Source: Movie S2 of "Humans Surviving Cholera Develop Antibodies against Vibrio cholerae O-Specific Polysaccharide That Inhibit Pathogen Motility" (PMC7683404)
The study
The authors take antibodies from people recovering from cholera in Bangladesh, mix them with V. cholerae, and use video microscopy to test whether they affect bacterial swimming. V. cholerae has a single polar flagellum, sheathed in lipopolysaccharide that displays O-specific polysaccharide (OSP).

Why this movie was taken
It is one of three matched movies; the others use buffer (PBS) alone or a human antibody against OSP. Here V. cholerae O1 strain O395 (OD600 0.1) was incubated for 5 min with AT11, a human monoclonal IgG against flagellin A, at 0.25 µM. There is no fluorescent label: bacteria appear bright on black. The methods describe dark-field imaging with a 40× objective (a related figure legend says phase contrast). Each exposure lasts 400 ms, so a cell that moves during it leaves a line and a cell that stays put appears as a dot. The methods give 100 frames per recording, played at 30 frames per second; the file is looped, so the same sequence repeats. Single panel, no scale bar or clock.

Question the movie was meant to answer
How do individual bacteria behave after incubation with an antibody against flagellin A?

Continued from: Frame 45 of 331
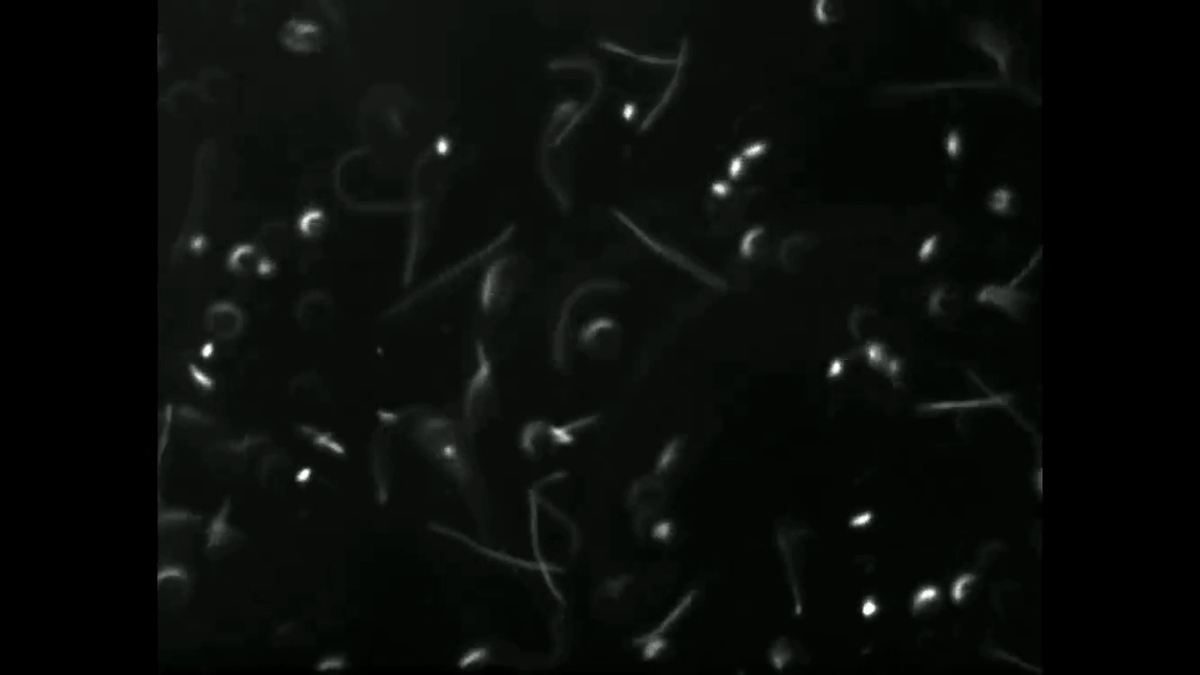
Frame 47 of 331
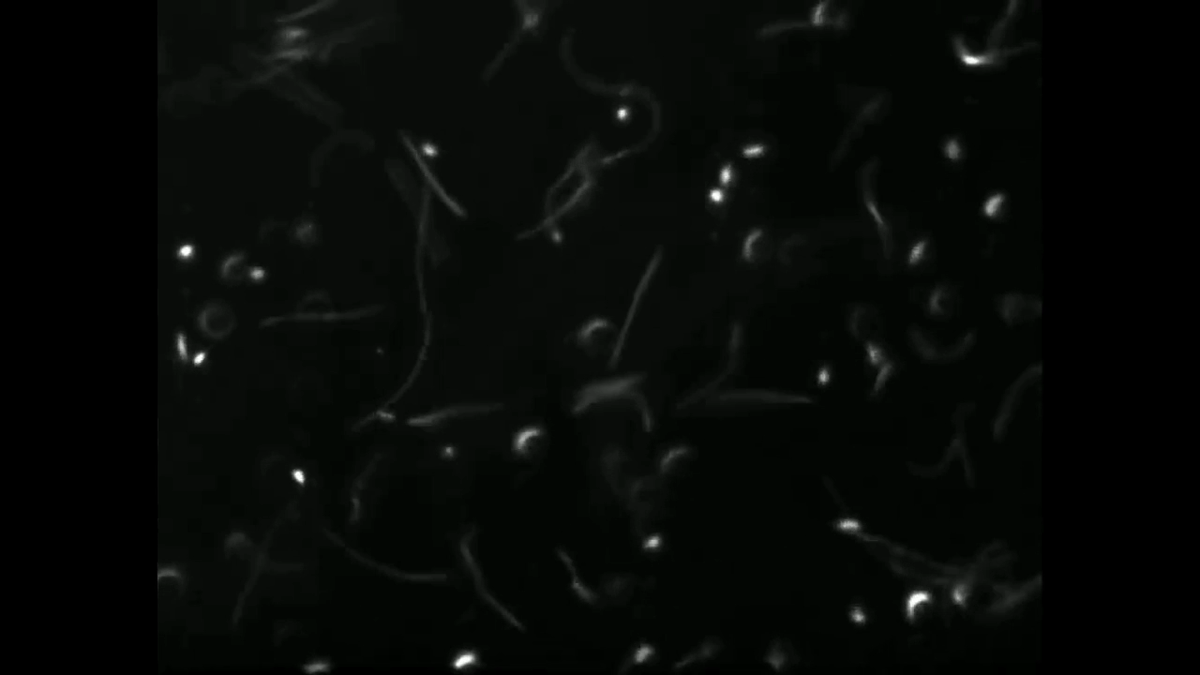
AT11-treated cells keep full-looking propulsion: one new track runs as a long, smooth S-curve within a single exposure, so that cell's motor drove steady thrust without stalling. A bright streak left of centre lasted only one exposure, probably another cell slowing at a turn.

The swimmer overlapping a drifting crescent near the centre still covered it one exposure later, then was gone, leaving the crescent alone and drifting. If they touched, the antibody did not hold them together. In the upper right, the rear cell barely moves while its former partner slides away and closes on the leading cell, so depth-dependent flow or attachment to glass explains that grouping better than crosslinking. At right, a short, changing arm remains beside the fixed cell, so contact there is still open.

The slow rod at far left has now closed a full circle, returning in about 6 s to where it first stood out and moving against its neighbours' drift as it climbs. It covers about a third of the length of a typical fast track per exposure, so its motor works but propels it weakly. In other strains of V. cholerae, such tight orbits come from pili gripping the surface [PMC4624765]; here that is only a guess, and AT11 is another.

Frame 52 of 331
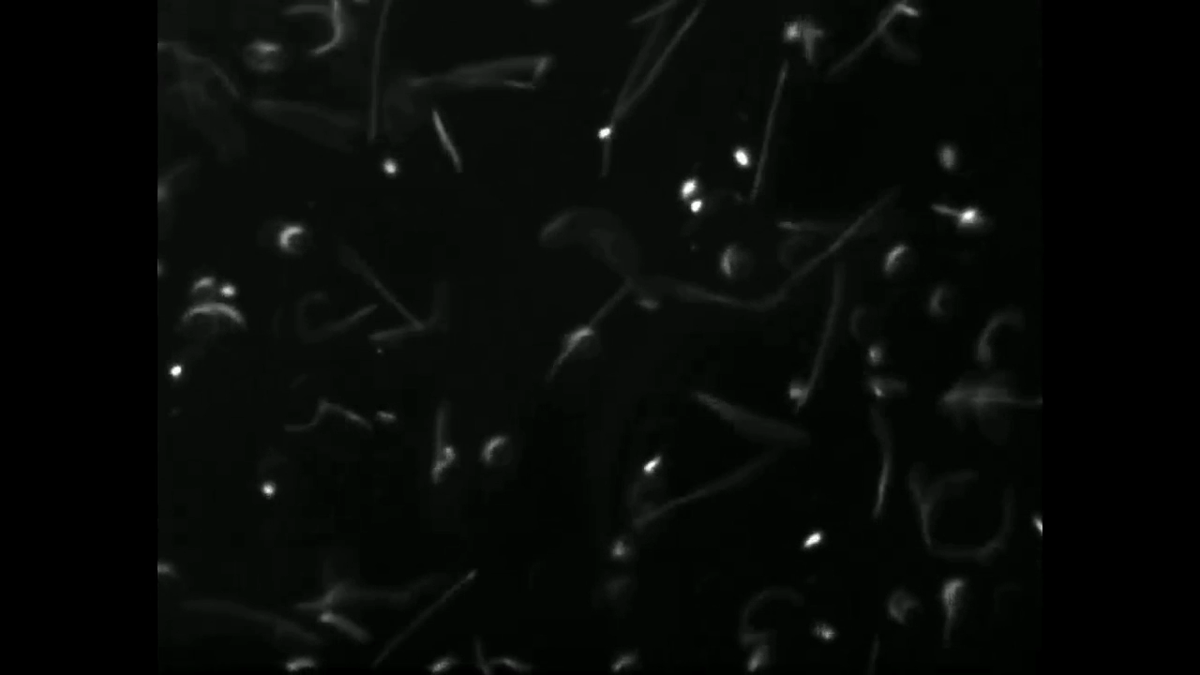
AT11-treated cells keep swimming at much the same level, and their flagella still support turning. In the current exposure one track broadens and sharpens along its length near a three-way junction, probably a swimmer changing depth and perhaps reorienting, though crossing cells could add arms. A broad V nearby and a U-shaped path at lower right also fit working motors.

Encounters again leave no lasting bond. In the upper left, a burst of tracks converged on a drifting cell, then thinned to one, leaving that cell alone. The central crescent was twice overlapped by a swimmer and was alone between the two passes. In the upper right, one of the close pair slides past its neighbour while the third cell falls behind, further favouring chance passing. The shape beside the fixed cell at right changes each exposure and now looks separate, which weakens the case for attachment there.

The slow circling rod at far left almost halts for three exposures, then probably resumes: a longer, curved trace now arches over the drifting ring where the rod's next lap would pass. If this is the same cell, its motor slowed and recovered with AT11 present, which argues against a lasting block.

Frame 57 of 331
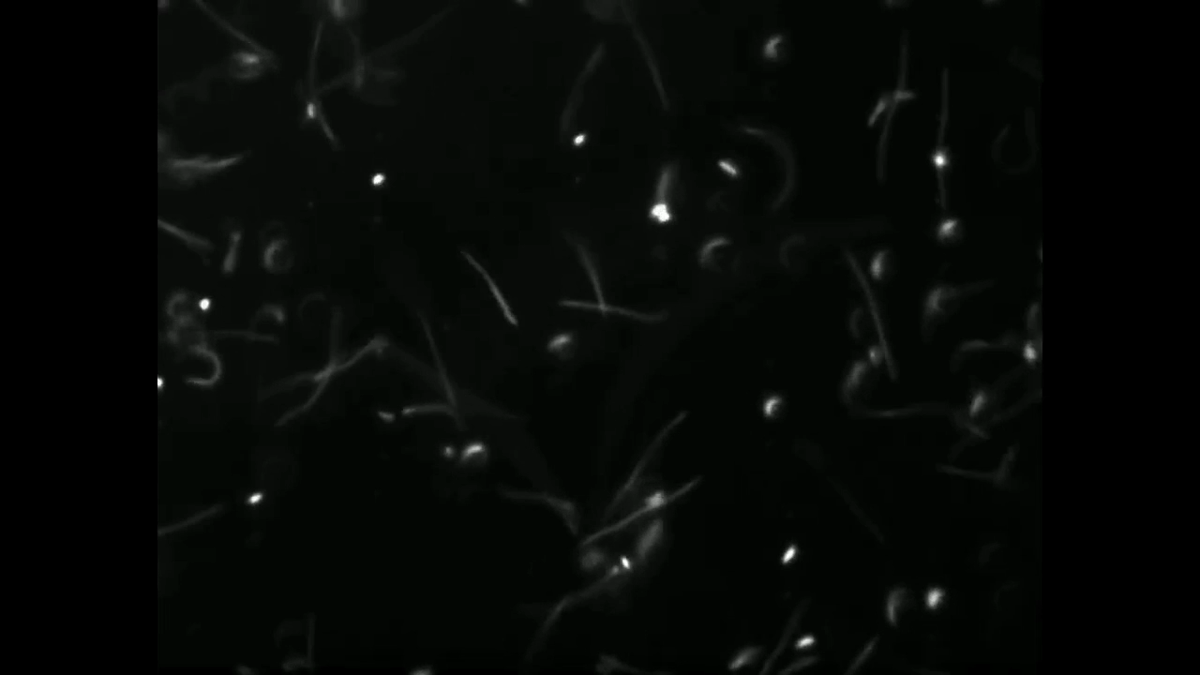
AT11-treated cells keep delivering thrust and turning, with fresh long, hooked and V-shaped tracks in each exposure, so flagellar propulsion shows no progressive failure.

Swimmers meet drifting cells repeatedly without staying. In the right half, a track touched one drifting crescent from one side, the next exposure showed a track on its opposite side, and then the crescent was alone, as expected if one swimmer passed it. A nearby drifting dot was met by tracks in several exposures and is now also alone. If surfaces touched, AT11 did not hold them.

The close pair in the upper right is less clear than I suggested: its two lobes have stayed together for all these exposures while drifting and rotating relative to each other, so real adhesion, or one dividing cell, remains possible alongside slow passing. A swimmer's track now reaches the pair.

Two further tests are open: left of centre, a drifting crescent is closing on a fixed dot, and at right a blurred body has sat beside a fixed cell for two exposures.

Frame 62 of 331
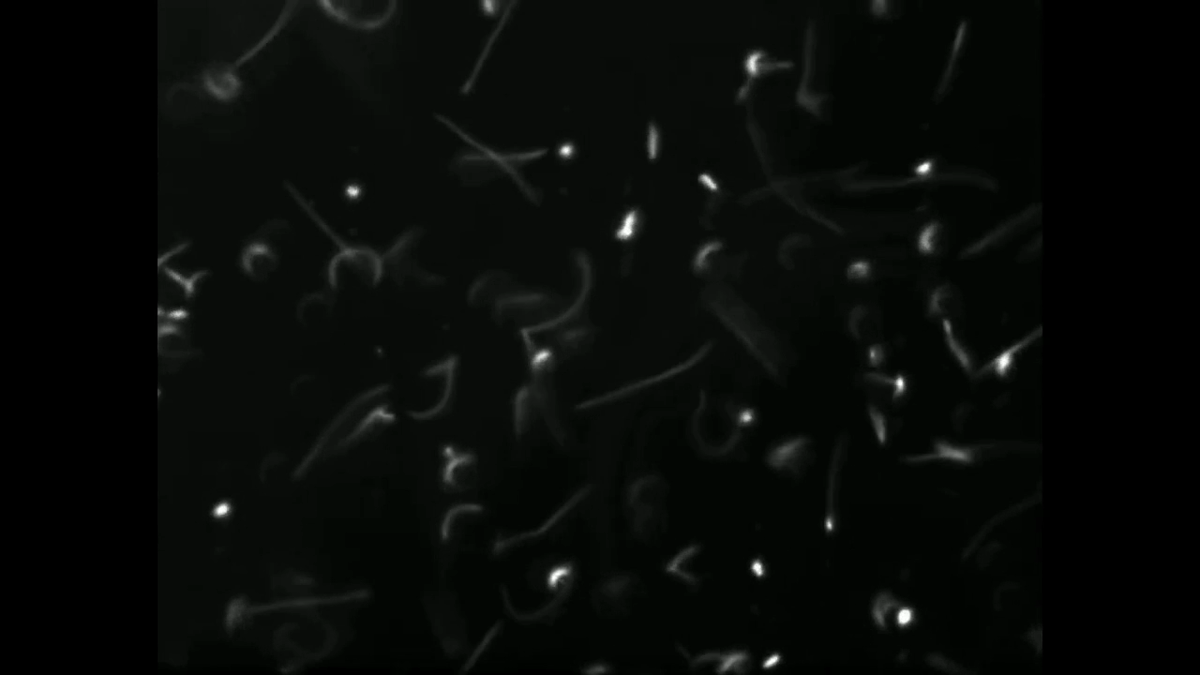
AT11-treated cells still convert motor torque into steady thrust: the current exposure holds straight, hooked and tightly curved tracks, including a U-shaped path beside a drifting cell. These curves fit swimming near glass or changes of heading, and speed shows no evident decline.

Encounters again mostly end without lasting contact. The blurred body beside the fixed cell at right was gone within two exposures. Other tracks kept passing close to that cell, and a short-armed bright spot lies beside it now, but none of these companions has stayed. Toward the bottom, a burst of tracks around a drifting cell cleared, and that cell sharpened and drifted on. The swimmer that reached the close pair probably passed to its other side and left.

The pair itself remains joined and keeps rotating as it drifts. This increasingly favours adhesion or one dividing cell over slow passing, but does not implicate AT11. Left of centre, the drifting crescent now overlaps its fixed neighbour, and at lower right a dot is closing on a slower crescent; neither yet shows attachment.

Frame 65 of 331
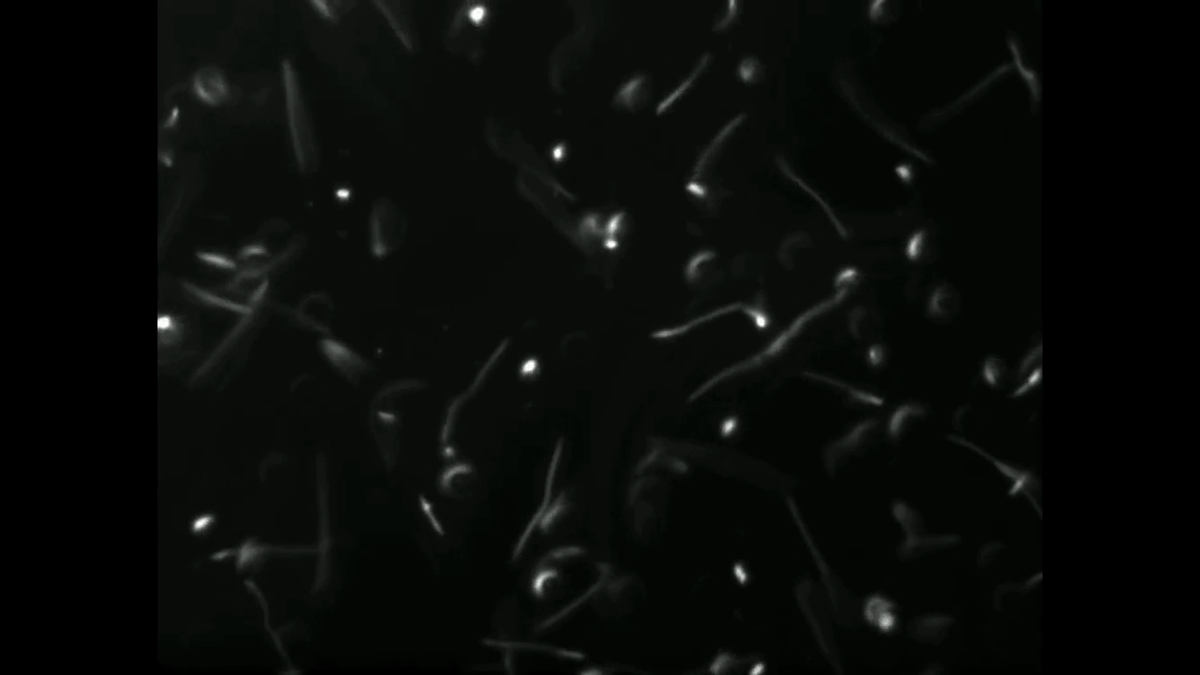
AT11-treated cells keep swimming without visible loss of thrust, as each exposure holds new long tracks. Near the centre, one cell's track bends sharply and ends in a bright point, suggesting that it slowed after reorienting; whether it stays stopped is not yet known.

One drifting crescent to the right of centre is met by tracks in three successive exposures, from its right, then its left, then its lower left. One swimmer returning or several passing could produce this, but the crescent simply keeps drifting, so nothing visibly accumulates on it.

The close pair weakens my leaning toward adhesion: after tracks crossed it, its lobes now show a narrow gap, with a blurred swimmer trace beside them. They may be separating, although rotation could also reveal the gap. Left of centre, the drifting crescent is sliding off its fixed neighbour, consistent with passing at a different depth. At lower right, the faster dot now overlaps the crescent, so attachment there remains untested.

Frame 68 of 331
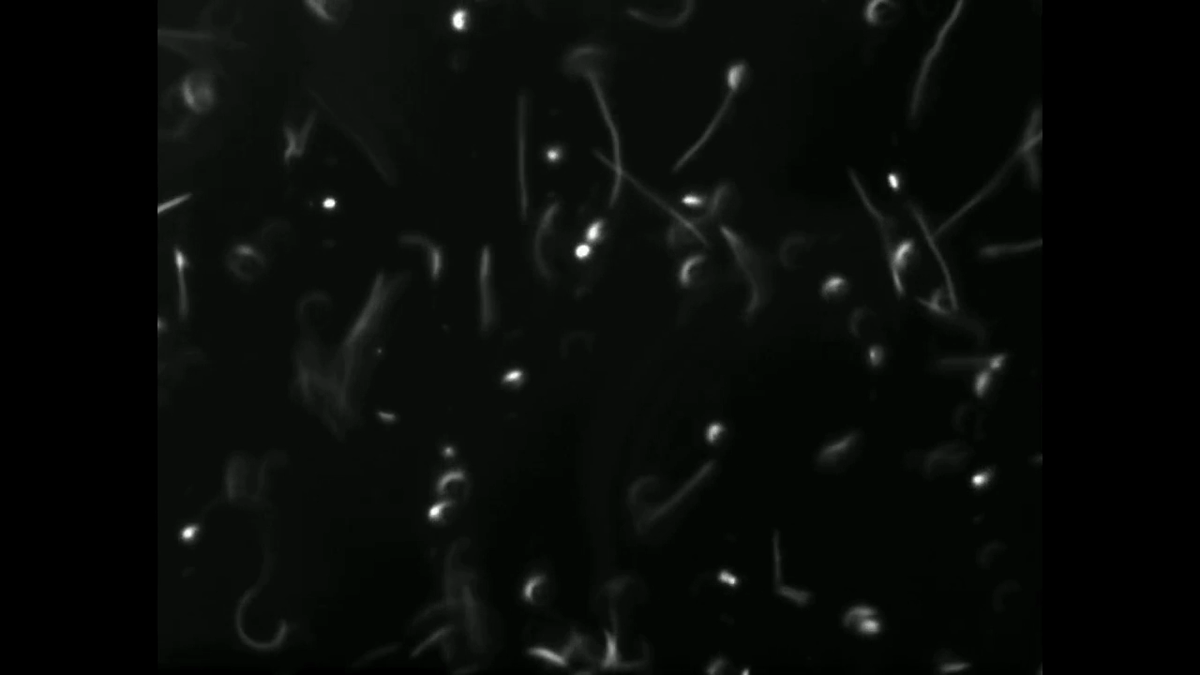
AT11-treated cells keep swimming and turning, with fresh straight and L-shaped tracks and a wide hook at lower left, so their motors and filaments still deliver thrust. The swimmer that ended in a bright point near the centre did not stay stopped: a short streak lay close by in the next exposure, then a blurred hook, then nothing, consistent with a brief slowdown before it left. At right, a streak with a bright end gives way to a dot at nearly the same spot, perhaps another pause just beginning.

Several tracks fanned through the close pair, then cleared without leaving a cell attached. The pair's lobes remain neighbours with a narrow gap, so separation is not established. The crescent right of centre, crossed again, drifts on alone.

Two contacts remain open. At lower right, the faster dot has not passed its crescent, and they now drift together. Left of centre, a cell making short movements now sits beside the drifting crescent.

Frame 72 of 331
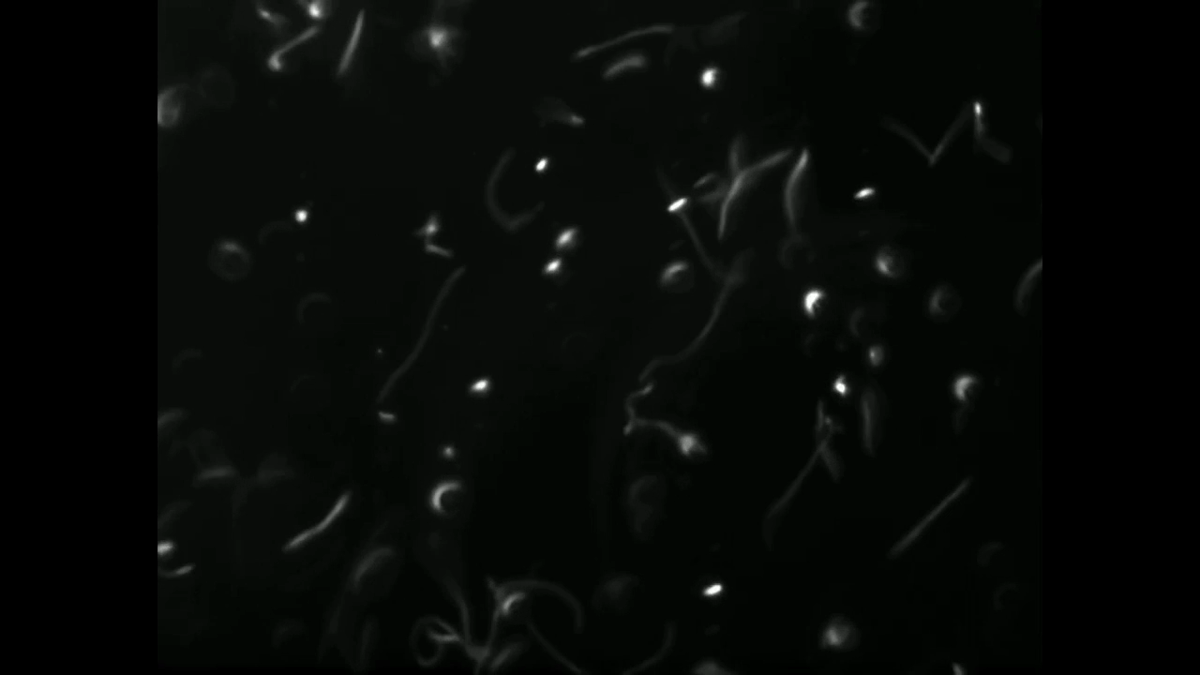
AT11-treated cells keep swimming, turning and restarting after stops. The possible pause at right was brief, since no dot remained there in the next exposure.

Two longer encounters are informative. Above the centre, a swimmer probably slowed to a bright streak beside a drifting rod and stayed close as compact, changing traces for three exposures. Long tracks now branch just beyond, and the rod is alone apart from a faint crossing track. Just below the centre, a drifting cell similarly gained a neighbouring streak, then a dot, then a branched trace, and now a kinked track runs from it. Reorientation near another cell, or brief weak contact, could explain both; different swimmers could also contribute.

Left of centre, the active cell beside the crescent has left it. Two touching cells in the upper middle now show a clear gap, again arguing against a lasting crosslink. The lower-right dot and crescent remain together, so contact there stays open.

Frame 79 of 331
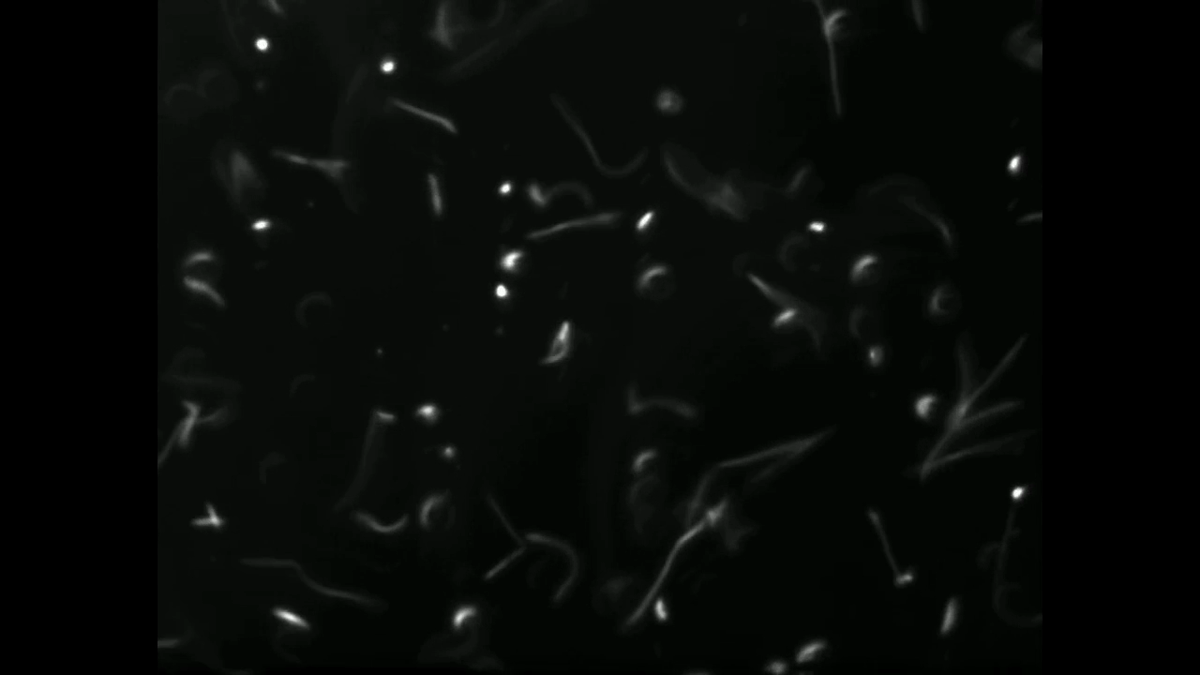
AT11-treated swimmers keep full-looking thrust and keep turning: straight, hooked and zigzag tracks fill each exposure, and a many-armed fan at right probably marks one cell reversing several times or several cells crossing.

The longest-open contact now resolves against a durable crosslink. At lower right, the faster dot emerges from its crescent as a second lobe, then pulls clear ahead of it, so slow passing at different depths, or at most a weak contact, fits best. The encounter just below the centre also ends, leaving the drifting cell alone. At the bottom, tangled tracks surround another drifting cell, then clear without a companion.

The upper-middle pair keeps its gap, and the two cells drift in parallel at nearly constant spacing, as shared flow would produce, though an unseen link remains possible. The rod near the upper centre turns slowly as it drifts, probably passively, while swimmers cross nearby without collecting on it.

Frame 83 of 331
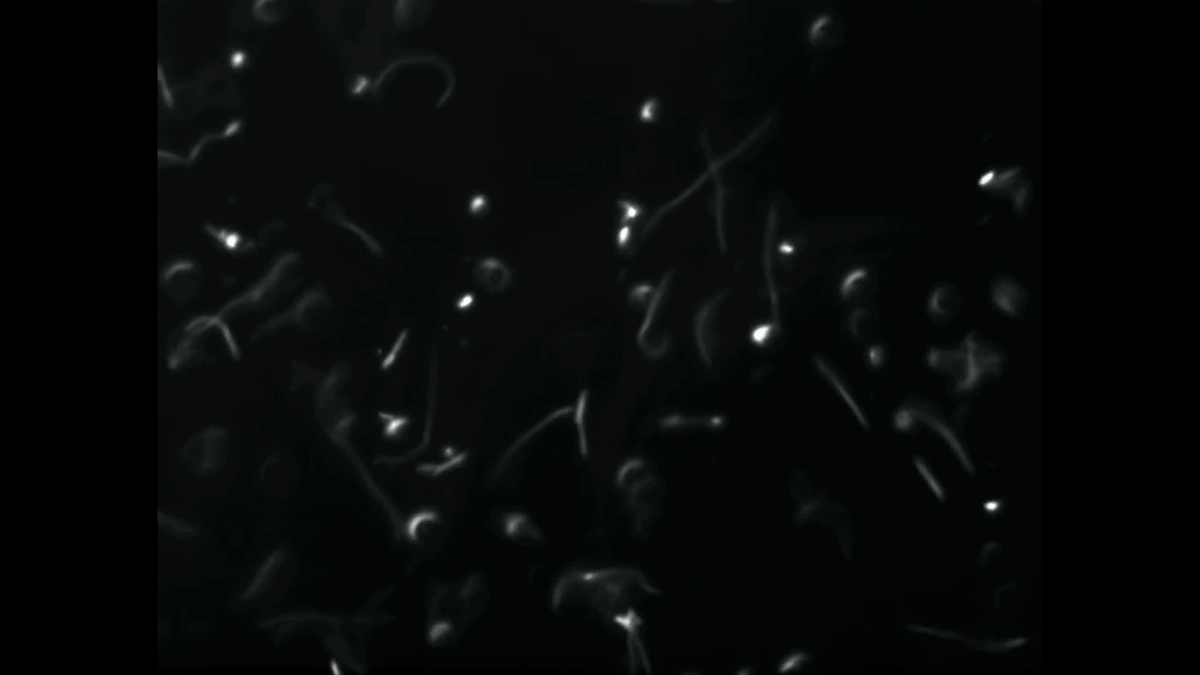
AT11-treated cells keep swimming and reorienting without visible loss of thrust. Just below the centre, a hooked track gives way to a compact V, then to a short streak with bright ends. If this is one swimmer, it slowed, turned and moved off again, so its motor and filament were not locked.

The upper-middle pair now looks less like a linked unit: its spacing widens, and one cell defocuses into a ring while its partner stays sharp. Different depths and shared flow explain their parallel drift better than a tight crosslink.

Swimmers still gather only transiently. A star of tracks in the right half clears within an exposure, and the many-armed fan disperses, leaving its neighbouring drifting cell without a lasting companion. One encounter is open: near the upper centre, a blurred trace beside the drifting rod becomes a bright V, then a compact spot that still touches or overlaps it. Weak attachment, lingering or passage at another depth could explain this.

